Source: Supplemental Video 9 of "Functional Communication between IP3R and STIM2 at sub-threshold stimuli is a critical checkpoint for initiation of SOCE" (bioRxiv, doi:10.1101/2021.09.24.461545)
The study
The authors image STIM2, a calcium-sensing protein of the endoplasmic reticulum (ER) membrane, in human HEK293 cells, and ask what controls its distribution and mobility close to the plasma membrane. The N-terminal part of STIM proteins lies inside the ER and binds calcium; STIM1 and its relative STIM2 respond to different ER calcium levels.

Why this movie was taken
It compares normal STIM2 with a chimera in which the STIM2 N-terminus is replaced by that of STIM1. Left panel, 'TkS2 Control': normal STIM2. Right panel, 'S1N-S2C Chimera': STIM1 N-terminus on the rest of STIM2. Both are expressed from a weak (TK) promoter; the greyscale signal is the fluorescent tag on the protein (YFP according to the related figure). Imaging is by TIRF microscopy, which shows only a thin layer at the bottom of the cell, next to the plasma membrane. 'Basal' means no stimulus is added. One frame every 10 s; the clock (min:s) runs from 00:00 to 01:40. No scale bar.

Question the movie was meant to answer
Does the identity of the N-terminus affect how STIM2 is distributed near the plasma membrane, and how it behaves over time, in unstimulated cells?

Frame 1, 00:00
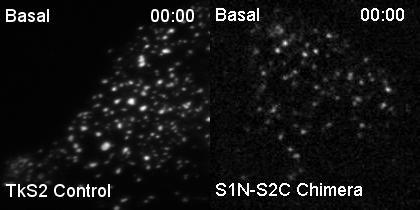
STIM2 spans the ER membrane, with its N-terminus sampling calcium inside the ER and its C-terminus facing the cytosol. In other work, calcium loss from the luminal domain makes STIM proteins cluster and extend their cytosolic part. A basic tail then binds plasma-membrane phosphoinositides, trapping the clusters at ER-plasma membrane junctions, where they can open Orai calcium channels. STIM2's sensor binds calcium more weakly than STIM1's, so it responds to smaller falls in ER calcium and some of it is already engaged at rest [PMC11506743]. The chimera keeps STIM2's cytosolic tail but senses calcium through STIM1's N-terminus, testing whether that sensor sets resting clustering and mobility.

In this unstimulated control cell, STIM2 is already gathered into many discrete puncta of varied size across the footprint, with little signal between them, as expected if much of the near-membrane pool sits at junctions. The chimera also forms puncta, but they are sparser and mostly faint, some drawn out or hazy. The visible noise suggests that its weak signal has been amplified for display, so the true brightness gap is probably wider than it looks. Its STIM1 sensor probably stays calcium-loaded, leaving fewer molecules clustered at junctions, although lower expression or looser adhesion could contribute. One frame cannot separate anchored clusters from protein passing through in mobile ER or on growing microtubule ends; persistence over the next frames should help.

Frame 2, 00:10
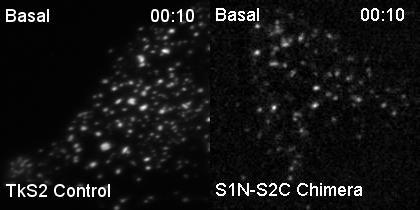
Over these ten seconds normal STIM2 stays put while the chimera's puncta rearrange, which favours anchored clusters in the control. Nearly all the larger STIM2 puncta keep their place and approximate brightness, as expected if their cytosolic tails hold them at ER-plasma membrane junctions. Individual molecules could still exchange within these stable clusters.

The chimera loses several of its brightest puncta, and others appear where there was little signal, some elongated or irregular. A few sites persist, one of them brightening and a hazy one becoming compact, so neither whole-cell drift nor a focus change explains the turnover. Because the chimera retains STIM2's cytosolic part, its calcium-loaded STIM1 sensor probably leaves that tail less exposed for membrane binding. Its puncta may then be protein carried by moving ER tubules or microtubule tips, or brief contacts that form and dissolve; a ten-second gap is too long to tell travel from disappearance and reappearance.

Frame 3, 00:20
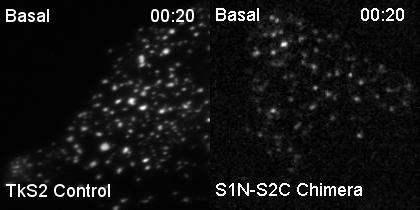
Normal STIM2 remains anchored, while the chimera continues to redistribute, now across two successive intervals. The control's larger puncta hold their places again with only slight changes in shape or brightness, strengthening the case for clusters held at lasting ER-plasma membrane junctions.

The chimera is not uniformly mobile. A hazy patch near the upper edge of its footprint condenses into its brightest punctum, while a nearby bar-shaped patch fades to haze and an isolated spot appears lower down. Several central puncta remain at or near their earlier sites, but some dim, and one becomes more elongated. This mixture suggests that ER repeatedly approaches certain membrane sites while its chimera content rises and falls, probably because few of its calcium-loaded molecules expose the membrane-binding tail long enough to stay. Small vertical movements of the ER through the thin TIRF layer could also produce this flicker, and ten-second sampling still cannot separate that from lateral transport.

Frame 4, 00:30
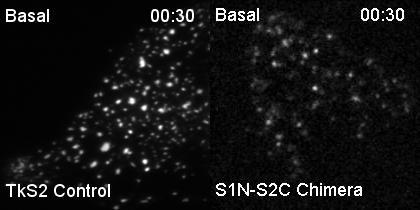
The chimera keeps turning over, but it refills sites it has used before, while normal STIM2 stays anchored for a third interval. Three compact upper puncta that were bright at 00:00 and had dimmed by 00:20 come back together at the same positions. Nearby, the patch that was bar-shaped at 00:10 and hazy at 00:20 condenses again. Returning to the same places is better explained by fixed ER sites whose chimera content rises and falls than by protein travelling past on microtubule tips. The brightest punctum, which had condensed by 00:20, has already faded to an elongated patch, so condensing into a compact spot did not commit it to lasting capture. A central punctum stays in place and brightens again, so a few sites do retain protein.

Gains and losses side by side argue against focus drift or bleaching as the cause. They fit brief capture, or ER moving up and down through the TIRF layer at set places, with the STIM1 sensor probably leaving too few tails exposed for durable binding. In the control, the main STIM2 clusters hold. The whole footprint sharpens, probably a small focus change, so puncta that look newly separate, such as a close pair near the lower edge, need not be new. A new elongated cluster does appear near the cell's narrow end.

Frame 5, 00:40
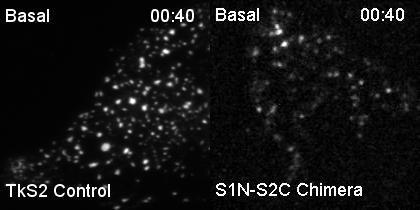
The chimera's near-membrane pool redistributes again, with protein returning to several sites after loss. The elongated patch near the upper edge condenses and brightens strongly almost in place, where the bright 00:20 punctum had faded. A spot toward the right side of the footprint also relights where one of the brightest puncta sat at 00:00. Refilling fits ER contact sites that last longer than the chimera's stay there, though vertical movement of the ER could look the same. Beside the refilled patch, a bright upper cluster emerges where there was only haze.

Meanwhile, a bright central punctum and two of the three compact upper puncta that had returned at 00:30 are lost again. A few sites remain, such as a neighbouring pair that sharpens, so turnover is still uneven. These brief stays probably reflect weak membrane capture when the STIM1 N-terminus is calcium-loaded. The repeated use of the same sites makes travel between sites less likely, although ten-second gaps cannot exclude it.

Normal STIM2 keeps nearly all its larger clusters in place, with small changes in shape and brightness, consistent with continued junctional anchoring.

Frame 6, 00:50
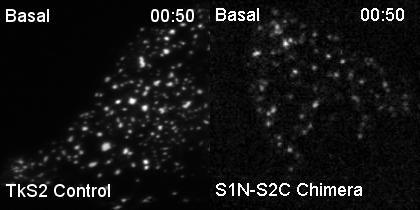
The chimera exchanges much of its near-membrane pool again, but protein builds up at some sites as others empty, as expected if capture is brief rather than absent. The bright upper cluster that had only just emerged from haze dims, whereas the strong focus beside it, which had refilled by 00:40, stays bright and gains a close neighbour, so stay times differ even between adjacent sites. A hazy patch near the left edge condenses into a bright, elongated punctum, and a faint central streak gives way to a compact one; both places held bright puncta at 00:10. Several upper-central puncta appear as a nearby pair and an isolated spot fade. Such streak-to-spot changes could reflect protein in an ER tubule gathering at a contact, or the tubule changing height within the TIRF layer.

Normal STIM2 keeps its large clusters in place. At the cell's narrow end, however, a hazy patch resolves into small, distinct puncta, so its peripheral pool is probably less fixed than the main junctional clusters, although local membrane movement could contribute.

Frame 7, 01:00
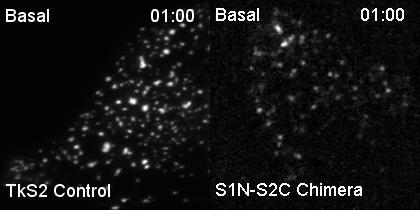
The chimera again empties from several near-membrane sites while refilling others, so its capture looks repeatable but short-lived. The upper cluster that had dimmed by 00:50 condenses into a bright, elongated punctum. Its return in the same area supports a lasting ER contact whose chimera content fluctuates, although the ER moving up and down within the TIRF layer still fits. The strong focus beside it stays but stretches toward its neighbour, as protein in a short ER tubule might.

Elsewhere, the bright left-edge punctum returns to haze after only one frame, one upper-central punctum vanishes and another dims. Spots strengthen along the left and right sides, at least two of them where puncta were bright at 00:40. These brief stays are consistent with a STIM1 sensor that seldom releases STIM2's tail for durable binding, but do not show its calcium state.

Normal STIM2 keeps its major clusters in place, but the largest, toward the lower edge, pinches into a two-lobed shape, so anchored clusters can still remodel locally.

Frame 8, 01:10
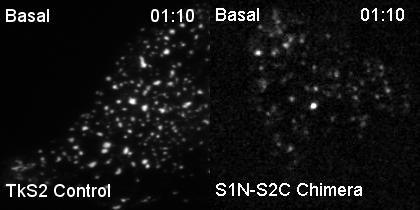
The chimera loads strongly at two near-membrane sites while emptying from others, so its weak resting capture is not limited to faint accumulations. A dim central punctum becomes the brightest in the footprint without clearly moving, at a place already loaded at 00:10 and 00:50, and the left-edge haze condenses into a compact spot again where a bright punctum had dispersed at 01:00. Brightening in place fits local gathering at an ER contact better than a passing microtubule tip, which would usually move on within ten seconds, but an ER tubule dipping deeper into the TIRF layer could look similar.

The upper cluster that recovered at 01:00 disperses to haze once more, its neighbour dims, and a lower-left punctum disappears. A few sites, including two toward the right side, persist. Loss beside gain again suggests that contacts outlast the protein's stay.

Normal STIM2 keeps its large clusters at their sites, but the largest, two-lobed at 01:00, now separates into two adjacent foci. Either one junction has divided or two neighbouring junctions have become resolvable. The signal at the narrow end keeps rearranging, in short streaks, supporting a less fixed peripheral pool.

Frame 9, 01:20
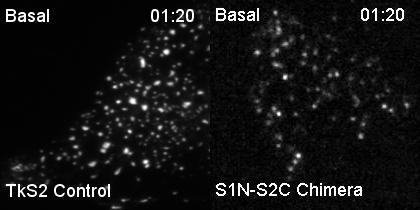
The chimera's strongest accumulation proves as short-lived as the others: the brilliant central punctum of 01:10 falls within ten seconds to a modest spot with a faint tail, apparently at the same place. Filling and then partly draining without clear displacement supports a local ER contact or a vertical ER movement over a travelling microtubule tip. The left-edge punctum also dims in place but survives.

Meanwhile, the chimera appears at many other sites, including bright foci on the left and right sides and a short row of puncta at the lower end. That row and a faint curved streak at right could be protein along ER tubules close to the membrane, though their continuity is not resolved. A central-right punctum persists and gains a neighbour. This redistribution without overall fading again argues against bleaching.

Normal STIM2 keeps its main clusters in place, consistent with its own N-terminus favouring durable junctional anchoring at rest.

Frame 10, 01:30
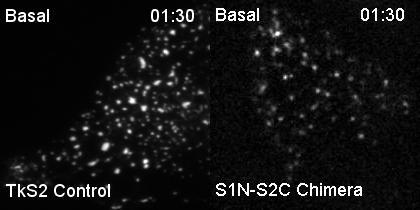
The chimera empties from most of its freshest near-membrane sites while loading others, so even multi-punctum structures stay only briefly. The short row at the lower end fades to faint haze within ten seconds, the bright left-side focus beneath the central region disperses, and the right-side foci dim. If that row was protein along an ER tubule, the tubule may have withdrawn from the TIRF layer or lost its contacts together.

Elsewhere the chimera gathers in place: a hazy central patch condenses beside a brightening punctum, the curved streak at right shrinks to a spot with a tail, and the upper cluster brightens once more. Several puncta persist, including one that gains a clearer neighbour, so retention varies between sites.

Normal STIM2 keeps its main clusters. The largest, which had separated into two foci at 01:10, closes up into one compact cluster again, and an elongated one rounds up. Anchored clusters therefore remodel locally without leaving their sites, probably as molecules shift within or between adjoining contacts; a quick rejoining fits two closely linked contacts better than a lasting division.

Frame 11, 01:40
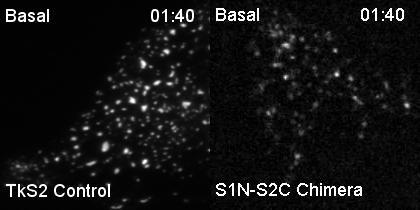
Normal STIM2 ends the movie with its main clusters still anchored, while the chimera is still exchanging its near-membrane pool. The chimera's bright upper cluster disperses to haze again, the compact punctum at its left margin dims, and a central pair almost disappears. Meanwhile, a patch beside the upper cluster brightens. A bright punctum returns in the lower region at the site of one member of the faded row, and a spot on the right side strengthens where one was bright at 01:20. Two upper-central puncta stay exactly in place. One of them, now brighter, has been detectable in every frame, so some chimera is retained at rest. A right-central spot extends a short streak, perhaps protein along an ER tubule.

In the control, the main clusters keep their sites; a closely spaced pair near the lower edge becomes less separate.

Across 100 seconds, about 86% of STIM2 puncta are found again in place ten seconds later, against about half of the chimera's. More than half of newly appearing chimera puncta light up where one had been before. The N-terminus therefore appears to govern how long resting STIM2 stays at a near-membrane site more than where those sites are, probably through calcium sensitivity. With one cell each and calcium unmeasured, expression or ER-height differences remain possible contributors.

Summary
STIM2 senses calcium inside the ER through its N-terminus. When that domain loses calcium, STIM proteins are known to cluster and expose a cytosolic tail that binds the plasma membrane, trapping them at ER-plasma membrane junctions. Normal STIM2 is already gathered into many discrete puncta at 00:00. The main ones keep their sites through 01:40, as expected of anchored clusters; about 86% of all puncta are found again in place after ten seconds. Some remodel: the largest becomes two-lobed (01:00), separates into two foci (01:10) and closes up again (01:30). The pool at the cell's narrow end is less fixed.

The chimera has the same tail but STIM1's sensor. Its puncta are sparser and fainter, and only about half are found again after ten seconds. Yet it keeps returning to the same places: more than half of newly appearing puncta lie where one had been before, against about 3% expected by chance. Three upper puncta bright at 00:00 dim and return together at 00:30; one upper cluster is bright at 00:40, 01:00 and 01:30, dimmer in between; a central site loads at 00:10, 00:50 and most strongly at 01:10. Gains accompany losses throughout, arguing against bleaching or focus drift. The STIM1 sensor probably stays calcium-loaded at rest, making capture brief.

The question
Yes: in these cells, replacing the N-terminus changes both distribution and behaviour. Normal STIM2 forms denser, brighter, lasting clusters, whereas the chimera forms fewer, mostly transient ones at recurring sites, although some persist. The 00:00 frame shows the distribution difference; comparing 00:00, 00:50 and 01:40 shows the control's stability; comparing 00:00, 00:20 and 00:30, then 01:00 to 01:30, shows the chimera's loss and return best.

The movie answers partly: the contrast in behaviour is clear, its cause is not. There is one footprint per construct here, although a second unstimulated STIM2 cell in the same study is similarly stable. Calcium is not measured, and expression or ER height may differ. The chimera's weak signal exaggerates its turnover somewhat, but dimming the control to match does not reproduce all of it. Recurring sites make lateral travel unlikely as the main cause, but ten-second sampling cannot separate capture and release from vertical ER movement.

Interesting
1. The chimera repeatedly reloads the same sites, so contacts may outlast the protein's stay there. The recurrence is well supported, and the growing-microtubule explanation is weak: in the companion movie, STIM1 and the reverse chimera, both with STIM1's cytosolic part, form long radial streaks that are absent here. Whether the sites are junctions is of moderate confidence, since ER bobbing within the TIRF layer could mimic it. Test: co-image a junction marker such as MAPPER and a luminal ER marker at about one frame per second.

2. Normal STIM2 clusters change shape without leaving their sites; the largest separates into two foci and rejoins within 30 seconds. Molecules may shift within or between adjoining junctions. The change is clear; the mechanism is a guess. Test: FRAP of single puncta and single-molecule tracking.

3. A minority of chimera puncta persist, including an upper-central one detectable in every frame. STIM2's tail binds the membrane lipid PIP2 more strongly than STIM1's [PMC3814058], so a few engaged molecules might suffice; endogenous STIM2 partners or locally low ER calcium could also hold them. The persistence is well supported, its cause is not. Test: express the chimera in STIM1/STIM2-knockout cells, and image it alongside an ER calcium indicator.

